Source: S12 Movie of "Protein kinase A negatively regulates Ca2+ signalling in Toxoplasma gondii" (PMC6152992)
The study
The authors switch off the kinase PKAc1 in Toxoplasma gondii tachyzoites and film parasites meeting cultured host cells, to test what the kinase does in cytosolic calcium signalling around host cell invasion.

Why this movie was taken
It follows calcium in an invading parasite under drug treatment. Parasites carry a conditional knockdown of PKAc1, switched off with anhydrotetracycline (ATc), and are in DCCD (50 µM in the matching figure), a not very specific inhibitor of H+ ATPases that can block vacuole acidification and so the activity of the membrane-damaging protein PLP-1. The movie caption says the parasites also lack PLP-1, but the matching figure does not, so the genotype is unsure. Parasites express GCaMP6 (green, brighter when cytosolic calcium rises) and mCherry (red, calcium-independent reference), overlaid on transmitted light; both together look yellow. Single panel, confocal, about 1.3 s per frame; printed clock from -59.85 to 525.35 s. Scale bar length not stated; host cell type not stated for this movie.

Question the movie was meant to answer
How does cytosolic calcium in the parasite change over time around invasion under this treatment, and what happens to parasite and host cell?

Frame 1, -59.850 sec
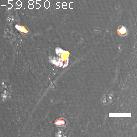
Tachyzoites of *Toxoplasma gondii* are lying among cultured host cells, and most of them have not visibly begun to invade. In other work, a rise in cytosolic calcium activates calcium-dependent kinases, which drive gliding and the secretion of micronemes, the organelles carrying adhesins and PLP-1. The parasite then pushes through a tight junction into a vacuole made from host membrane, and its calcium normally falls as it settles. PKAc1 is thought to be the brake that stops motility after entry by lowering calcium (PMC8809380), so ATc removes it here to see whether calcium stays high or rises again inside the host. DCCD partly blocks vacuole acidification and PLP-1-dependent membrane damage (PMC4223073), though it may also disturb the parasite's own proton pumps.

Calcium already differs between parasites. One in the central clump and the upper left tachyzoite carry strong GCaMP6 signal along with mCherry, suggesting raised calcium; the upper right one looks intermediate, and the parasite well below shows almost only mCherry, consistent with low calcium. The overlay gives no true ratio. The clump's pale neighbours are probably other parasites or debris. The host cells are thin and flat, showing only a faint edge-like line and granular patches. The negative clock suggests that zero marks a later event, probably invasion, but no entry is visible yet.

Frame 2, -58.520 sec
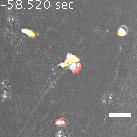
Some of the parasites are moving quickly over the host cells while others stay put. The upper left tachyzoite has advanced roughly half a body length or more along its long axis in about 1.3 s, as expected of gliding, in which an actin-myosin motor pulls on surface adhesins released from micronemes. The central clump has also shifted and rearranged. Because both moved in much the same direction while the host cell landmarks stayed still, flow carrying loosely attached parasites could contribute, but stage drift could not.

The clump now shows at least one elongated, GCaMP6-bright parasite beside a neighbour dominated by mCherry, so the pale neighbours noted earlier include at least one probable low-calcium parasite. The low-calcium parasite at the bottom has not moved, which fits calcium-driven motility without proving it. Fast movement can misalign the overlaid channels, so small colour differences within moving parasites are not calcium gradients. No parasite has visibly entered a host cell.

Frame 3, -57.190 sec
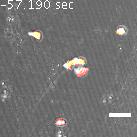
The upper left tachyzoite and the central clump keep travelling across the host cells, each by nearly half a body length. If the parasites are the usual 6 to 7 µm long, that is about 2 µm/s, within the range known for gliding. The upper left parasite now looks broad in front and narrow behind, and the GCaMP6-bright parasite in the clump forms an arc. Both shapes fit crescent-shaped cells turning or rolling as they glide, rather than constriction at an entry junction.

The clump's mCherry-dominated neighbour moves with its bright partner, so low calcium does not mean standing still here. It is probably stuck to the partner and towed, or both are drifting. Flow remains possible because the two groups again move in nearly parallel directions. The upper right parasite, with substantial GCaMP6 signal, barely shifts, further loosening the simple link between calcium and movement. No clear calcium change or host entry is visible.

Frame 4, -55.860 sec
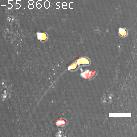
The clump is loosening as it crosses the host cell, and the bright arc now resolves into two rounded GCaMP6-positive bodies joined at a narrow waist. Together they are about twice as long as the single parasites, so my earlier reading of one curved parasite was probably wrong: these look like two tachyzoites touching end to end. A waist can also mark a parasite squeezing through an entry junction, but here both halves travel together over the surface, which argues against entry.

The mCherry-dominated neighbour moves at least as far as the bright pair and the gap between them widens, which weakens the towing idea. With the upper left parasite still advancing and the upper right one edging the same way, flow carrying loosely attached cells becomes more likely, though gliding may contribute. The bottom parasite stays put, probably firmly attached. No parasite shows a clear calcium change; the split tone across the upper left cell probably reflects movement between channels.

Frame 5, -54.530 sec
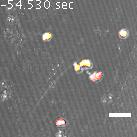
The two bright parasites stay joined but fold at their waist as they cross the host cell. The trailing body swings more upright and advances further than its partner, so the pair becomes shorter and more bent. A hinge like this fits two tachyzoites attached at their ends, perhaps incompletely separated sisters, and again argues against one cell squeezing through an entry junction.

The mCherry-dominated parasite travels furthest and widens its lead. A small pale body stays close behind it and moves with it, probably debris or a strand of shed material. Motion is still mostly in one direction but at different speeds, as expected of flow acting on cells held with different strengths, though gliding could add to it. The upper right parasite barely moves and now looks round, probably because it has tilted to be seen end-on. The bottom parasite remains anchored. The slight yellow tint at the leading mCherry cell is best explained by channel misalignment, so no calcium rise or entry is evident.

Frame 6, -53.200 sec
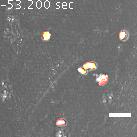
The upper left tachyzoite has nearly stopped after its earlier run and shows a compact outline, while the central parasites keep crossing the host cell. It has probably caught on the surface through its adhesins or paused in gliding. If flow is acting, it now moves only the more loosely held cells; differences in each parasite's own motility could give the same pattern.

The joined pair travels on as a unit, and a dark boundary now separates the two bodies, strengthening the reading of two tachyzoites rather than one cell constricted during entry. The mCherry-dominated parasite again goes farthest, about half a body length, and its reddest part has swung from the leading side to the lower side. It is probably rolling or pivoting, although its pale part could be an attached second cell. The bottom parasite stays anchored.

The pair and the upper left parasite keep strong GCaMP6 signal and the bottom one stays mCherry-dominated, so moving or stopping has no clear calcium change with it. No entry is visible.

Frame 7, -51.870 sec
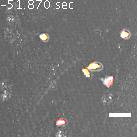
The two joined tachyzoites swing about their contact as they travel over the host cell: the trailing one turns sharply across its partner, leaving a narrow bridge between two distinct bodies. Such a free hinge supports two cells tethered at their ends, probably sisters or parasites held by sticky surface material, rather than one cell entering a host.

The mCherry-dominated parasite moves on about as far as the pair, now wedge-shaped, with the small pale body still trailing it. Its tone is more even, so the earlier split probably came from rolling or channel misalignment, and an attached second cell looks less likely.

The upper left tachyzoite slips back slightly while the upper right one edges forward. Uniform flow alone would not reverse one cell, so local attachment, rocking on a tether or the parasite's own motility probably contributes. The bottom parasite stays anchored. No clear GCaMP6 change or host entry accompanies these movements.

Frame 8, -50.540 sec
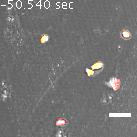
The joined tachyzoites are separating in their movements from the mCherry-dominated parasite. The pair advances only about a quarter of a body length, while the mCherry cell covers more than half a body length. The pair has probably met more adhesive drag on the host surface, though different heights in flowing medium or different gliding activity could also explain the gap. The rear member moves further than its partner and stays close to its end, so their contact still behaves as a flexible tether.

The mCherry cell again has a pale rear part, with the small pale body still behind it. In the pair, the transmitted-light outline lies ahead of or beside the fluorescence, so simple channel lag does not easily explain pale material trailing here. I was too quick to discount an attached second cell; clinging debris also fits.

The upper left tachyzoite shifts slightly and turns, suggesting pivoting on an attachment, while the upper right and bottom ones stay put. No clear calcium change or entry is visible.

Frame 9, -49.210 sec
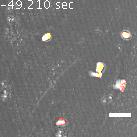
The two tethered tachyzoites fold into an L as they drift over the host cell. The front one turns upright with little net travel, while the rear one sweeps beneath it by well over half a body length. The front cell has probably caught on the surface through its adhesins, letting flow or the partner's own motility swing the rest around it.

The mCherry-dominated parasite still outruns the front member of the pair, advancing about half a body length with its pale part behind. The rear member of the pair now trails a similar pale extension, so transmitted light can lag the fluorescence in a fast-moving cell; my argument against channel lag was too strong, and an attached second cell is again uncertain.

The upper left tachyzoite creeps forward along its long axis, consistent with gliding or slipping. Its tone shifts from orange toward yellow, but movement between channels could explain this, so it is not a secure calcium rise. The others hold still, and no entry is visible.

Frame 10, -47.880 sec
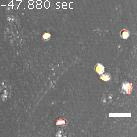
The front member of the tethered pair now acts as an anchor. It barely moves, while its partner swings beneath it by most of a body length to the leading side, where the two again meet at a narrow contact. Adhesins probably hold the front tachyzoite to the host cell, so that flow or the partner's own gliding carries the free cell around the hinge. Two compact cells on either side of this joint again fit a tethered pair better than a single parasite being squeezed during entry.

The mCherry-dominated parasite still travels more than half a body length. Its pale, granular part stays with it, whereas the partner's pale extension has vanished. Clinging debris or a second cell remains plausible, though lag in a moving parasite could contribute.

The upper left tachyzoite rounds up almost in place, probably tipping end-on, and the upper right one shifts slightly, so its offset mCherry rim is probably misalignment. The bottom one stays anchored. Both tethered parasites retain strong GCaMP6 signal, with no clear calcium change or entry.

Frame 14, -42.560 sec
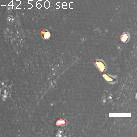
The joined tachyzoites have stopped travelling and now work against a fixed position on the host cell, which suggests that adhesins have caught and the parasites are using their own motors. The lower cell first swings back beneath its partner, then out again, ending with both cells stretched end to end across a narrow contact. Steady flow alone would not readily reverse that swing, so active flexing or twirling probably contributes, although recoil of an elastic tether could too. Both now look like slender, tapered tachyzoites, so their earlier roundness was probably tilt.

The mCherry-dominated parasite drifts almost out of view, more slowly than before, so whatever carried it, perhaps flow, may be weakening. The upper left parasite stays in place, then pivots; its displaced mCherry rim is probably channel misalignment. The upper right one slips slightly and the bottom one stays anchored. The pair keeps strong GCaMP6 signal without a clear rise or fall, and neither cell is visibly entering the host.

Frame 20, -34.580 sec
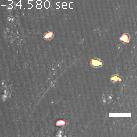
The tethered tachyzoites come apart and now behave as independent cells. Their narrow contact is lost within about 1.3 s of the stretched posture, and both remain intact, which settles that these were two parasites rather than one squeezing through an entry junction. The link was probably a weak adhesive tether or a remnant between sisters, broken by their pulling.

The lower cell jumps away and then only creeps on, and by about -36 s it has lost the refractile brightness that marks rounded parasites standing clear of the host. It has probably flattened against the host cell, or has started to enter it, though no junction is seen. The upper one pivots until its long axis lies nearly flat and edges in roughly the opposite direction. Diverging paths argue against flow as the main driver now. The mCherry-dominated parasite has left the field.

The two separated cells keep a high GCaMP6-to-mCherry balance. The upper left parasite does not: it turns almost in place while its GCaMP6 share drops to less than half of its value at -44 s, so an attached parasite that still looks extracellular is probably lowering its calcium. Tilt could exaggerate this drop. The upper right and bottom parasites hold.

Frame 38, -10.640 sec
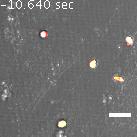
The anchored bottom tachyzoite switches from low to high apparent calcium while staying in place. It remains mCherry-dominated until about -22 s, then its GCaMP6 share climbs over roughly 10 s to a level like that of the former pair, and its body rounds and shifts only slightly. The tone changes over the whole body of an almost stationary cell, so a calcium rise is the likeliest reading, though tilt could contribute. In other work, cGMP signalling through PKG releases calcium from internal stores, triggering microneme secretion and motility, so this parasite may be preparing to move or invade. Loss of PKAc1 could favour the rise, but normal parasites also do this.

The upper left parasite finishes its calcium fall by about -28 s and stays mCherry-dominated as it rounds up. The upper former partner draws up from flat to nearly end-on; its GCaMP6 share dips until about -17 s and partly recovers.

The lower partner shows a narrow waist between a larger rear part and a small front bead from about -33 to -21 s. It could be passing an entry junction, but bending or twisting on the surface would look similar, and no clean front-to-rear passage follows. Its GCaMP6 share slips only modestly. Calcium appears to be controlled separately in each parasite.

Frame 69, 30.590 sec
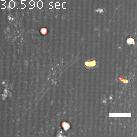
The upper former partner is now the best candidate for invasion, and its change begins as the clock passes zero. A narrow front lobe, less refractile than the rest, extends from the rounded body with a waist between them. Over the next 15 to 20 s the waist and the dimmer region shift backward, and the bright rear shrinks. A parasite passing through a moving junction would look like this, in line with other work in which the body is transiently constricted during entry (PMC6893294). Tipping from end-on to flat must contribute, since the cell also lengthens by about a quarter, so entry remains probable rather than proven. Its GCaMP6 share does not fall meanwhile and even recovers slightly, so calcium stays high through the apparent entry.

The lower partner keeps creeping, by less than half a body length, and its GCaMP6 share steps down to about a third. It is already poorly refractile, so it may have entered earlier or may lie flat on the host.

The bottom tachyzoite holds its raised calcium until about 7 s; pale frames in between are ones where its refractile body swamps both reporters. Its GCaMP6 share then declines, so it made one calcium transient lasting about half a minute. Both upper parasites stay rounded and nearly stationary.

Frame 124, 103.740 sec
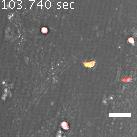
The upper former partner finishes losing its refractile look and keeps its calcium high. The last bright part, at its rear, shrinks until about 60 s and is gone by 75 s, while its GCaMP6 share stays at the same strong level to 104 s. It now lies flat, still and low in contrast, as expected of a parasite inside a host cell. In companion films with PKAc1 still present, the invading parasite's GCaMP6 share is nearly gone within 15 to 25 s of clock zero; here it persists far longer, which suits a missing PKAc1 brake, though DCCD could also contribute.

The lower partner does the opposite. Its GCaMP6 share dwindles from about 33 s and is essentially gone by about 76 s, leaving mCherry dominant over the whole body. Calcium has probably fallen, with or without entry. It creeps forward by less than half a body length.

The rounded parasites rock in place and also quieten: the bottom one loses the rest of its raised GCaMP6 share by about 45 s, and the upper right one's weaker share fades by about 70 s. Calcium can therefore fall in parasites that still look extracellular, so a fall alone does not mark entry.

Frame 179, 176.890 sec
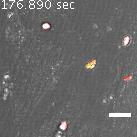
The former partners keep opposite calcium states, and the GCaMP6-rich upper tachyzoite slowly reorients without leaving its site. From about 115 s it turns from nearly flat to oblique, by roughly 25 degrees, with no clear net travel. A newly internalised parasite turning inside its vacuole, kept active by unbraked calcium, would behave like this, but an attached extracellular cell could pivot similarly. As it turns, its GCaMP6 share slips by about a quarter, mostly after 130 s, so calcium may have begun to ease while remaining clearly raised; the turn itself could also change the apparent balance. Its lower end looks richer in GCaMP6 and its upper end in mCherry from about 153 s, although tilt and channel misalignment prevent calling this a calcium gradient.

The lower partner stays mCherry-dominated and creeps only about a quarter of a body length. Its low-calcium state has now held for about 100 s, so that fall was not a brief dip.

The upper right parasite shifts and flips between elongated and round, and the upper left one also moves slightly, as expected of loosely attached extracellular cells. Faint round bodies become clearer above the upper partner, perhaps host vesicles or a focus change. The host cell shows no obvious collapse, and no entry or exit is visible.

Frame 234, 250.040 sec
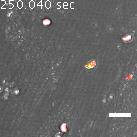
The upper former partner has stopped turning and holds its oblique, slightly curved posture, with no sign of leaving. Its GCaMP6 share settles on a plateau, lower than before it turned but still well above that of every other parasite, so raised calcium persists beyond four minutes. This still fits calcium that is not fully braked without PKAc1. Its upper end stays richer in mCherry although the cell hardly moves, so motion between channels is a weaker explanation. Yet calcium should even out across so small a cell within seconds, making tilt, uneven reporter distribution or a fixed channel offset likelier than a real gradient.

The lower partner remains mCherry-dominated and nearly fixed, shortening slightly in outline, probably through tilt.

The upper left parasite creeps roughly half its visible width until about 214 s, then stops, while the upper right and bottom ones rock, as expected of loosely attached extracellular cells. Host granules beside them keep their arrangement, giving no sign of host collapse. No entry or exit is visible.

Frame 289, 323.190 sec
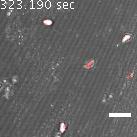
The upper former partner now lowers its calcium, more than four minutes after the clock passed zero. Its GCaMP6 share begins to fall at about 265 s, flickers back briefly near 283 s, and is almost gone by 310 s, leaving an mCherry-dominated cell that keeps its place and oblique posture. Such a fall over about 45 s, after minutes of raised signal, suits calcium being pumped back into stores or out of the cell. Bleaching is a poor explanation, since the mCherry drops only slightly meanwhile, and in the companion film of PKAc1-depleted parasites without DCCD the invader keeps a strong GCaMP6 share past 400 s under similar filming.

If this parasite is inside a host cell, its calcium was slow to fall rather than permanently unbraked. Residual PKAc1, other clearance routes, fading calcium release or an effect of DCCD could explain the recovery. The lower partner remains mCherry-dominated and almost fixed, so both now appear calcium-low, their falls separated by nearly four minutes.

The rounded parasites still pivot in place, and the host cell shows no obvious collapse. No entry or exit is visible.

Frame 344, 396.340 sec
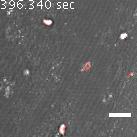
The upper right parasite raises its calcium while still rounded and refractile, the first clear rise in this cell. Its GCaMP6 share is near zero until about 340 s, climbs within a few seconds as the cell tips from elongated to round, stays high until about 385 s and fades by about 400 s. It also appears in frames where the cell holds still, and at other times the parasite is just as round without it, so a calcium transient is likelier than misalignment or tilt. An attached parasite without PKAc1 can thus still switch calcium on and off again without entering.

The upper former partner stays in its low-calcium state, about 85 s after its fall finished, with no rebound. The reporter still responds in its neighbour, so bleaching does not explain the low signal. Calcium clearance therefore probably still works, though slowly, despite PKAc1 depletion. The cell slides about a third of a body length past fixed host granules, perhaps shifting with its vacuole. The lower partner also remains mCherry-dominated.

The other rounded parasites rock in place. An unlabelled round body drifts away from the granules at the left, probably loose debris. Host collapse, entry and exit are not evident.

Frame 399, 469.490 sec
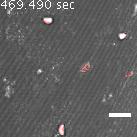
The upper former partner keeps its calcium low and holds its position, extending the quiet state to about 160 s since the fall finished near 310 s. Its mCherry turns faint near 457 s and recovers without any return of GCaMP6, so this is probably a focus change. No clear GCaMP6 signal remains in the other parasites now, but the upper right one carried a strong signal until shortly before this interval, so the reporter was probably still able to show a rebound, at least a strong one. If this cell is internalised, its low calcium fits a settled parasite with no drive to exit. DCCD and possible PLP-1 loss could also limit exit.

The lower partner's mCherry nearly disappears for moments near 432 and 454 s and returns within seconds at the same site, again suggesting focus or tilt rather than lysis.

The upper right parasite tips from round to elongated and back, now at low calcium, while the other two rock, as expected of loosely attached extracellular cells. The unlabelled body wanders back and forth with net drift, supporting loose debris. Nearby host granules stay put, and no host collapse, entry or exit is visible.

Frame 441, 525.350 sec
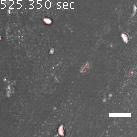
The upper former partner ends the movie in its low-calcium state, at the same site and in the same slanted posture. Its low state has therefore held for about 215 s without a visible GCaMP6 rebound. A weak one could be missed, since its mCherry also fades gradually through the late minutes, probably by bleaching with some focus change rather than lysis. The lower partner also stays in place, dim and mCherry-dominated. If the upper cell is internalised, calcium stayed high for more than four minutes and then fell, so clearance was probably delayed rather than lost with PKAc1. The movie alone cannot separate PKAc1 loss from DCCD's effects or prove entry.

The upper right parasite swings between round and elongated, and another parasite moves in and out at the left edge, both as expected of loosely attached extracellular cells. The unlabelled body drifts past stationary host granules, probably as loose debris. The host shows no obvious collapse, and neither partner exits.

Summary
*Toxoplasma* raises cytosolic calcium to drive microneme secretion, gliding and invasion, then normally lowers it once inside a host cell; PKAc1 is thought to be the brake (PMC8809380). Between -60 and about -45 s several tachyzoites crossed the host cells, probably partly carried by flow. Two GCaMP6-bright parasites travelled joined end to end, caught on the surface, flexed and came apart at about -41 s.

The upper partner drew up end-on, and from zero a less refractile front lobe and a waist spread backward over its body. By about 75 s its refractile look was gone, so it probably entered. Its GCaMP6 share stayed strong, eased by about a quarter between about 130 and 178 s as it turned oblique, then fell between about 265 and 310 s, with no visible rebound by 525 s. The lower partner lost its refractile look by -36 s, showed a brief waist, crept on slowly and lost its GCaMP6 share between about 33 and 76 s.

The rounded parasites stayed refractile and were probably extracellular, yet their calcium changed too. The upper left one's fell from about -44 to -28 s, the bottom one's rose at -21 s and was gone by about 45 s, and the upper right one's rose from about 340 to 400 s. The host showed no obvious collapse, and neither partner exited.

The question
Partly answered. Taking the upper partner as the invader, its calcium stayed high for over four minutes, then fell and stayed low: compare -42.560, 30.590, 176.890 and 525.350 s. In companion films with PKAc1 present, the invader's GCaMP6 share is nearly gone within 15 to 25 s of zero. With PKAc1 depleted and no DCCD, it stays high past 400 s apart from a brief dip near 200 s, and the host cell shrinks. Here clearance was apparently delayed, not abolished, and the host stayed intact.

Entry is probable rather than proven, and the overlay gives no true ratio. One parasite per film and an uncertain genotype mean that effects of PKAc1 loss, DCCD and PLP-1 cannot be separated.

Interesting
1. The joined parasites later lowered calcium nearly four minutes apart. They could differ in residual PKAc1, calcium release or entry. I am fairly sure of the difference, unsure of its cause and unsure they are sisters. Separate-channel ratios from many pairs, with PKAc1 stained afterwards in each cell, would test this.

2. Refractile, apparently extracellular parasites switched calcium both on and off. Lowering calcium may thus need neither entry nor full PKAc1. Confidence is moderate: the whole-cell changes lasted seconds to a minute, but tilt and bright transmitted light interfere. Ratio imaging of attached parasites blocked from invading, with and without ATc, would help.

3. The upper partner lost refractility from front to rear over about a minute from zero while keeping calcium high. This may be slow entry through a junction; lying down could mimic part of it. Staining surface SAG1 before permeabilisation, after filming, would distinguish outside from inside parasites.

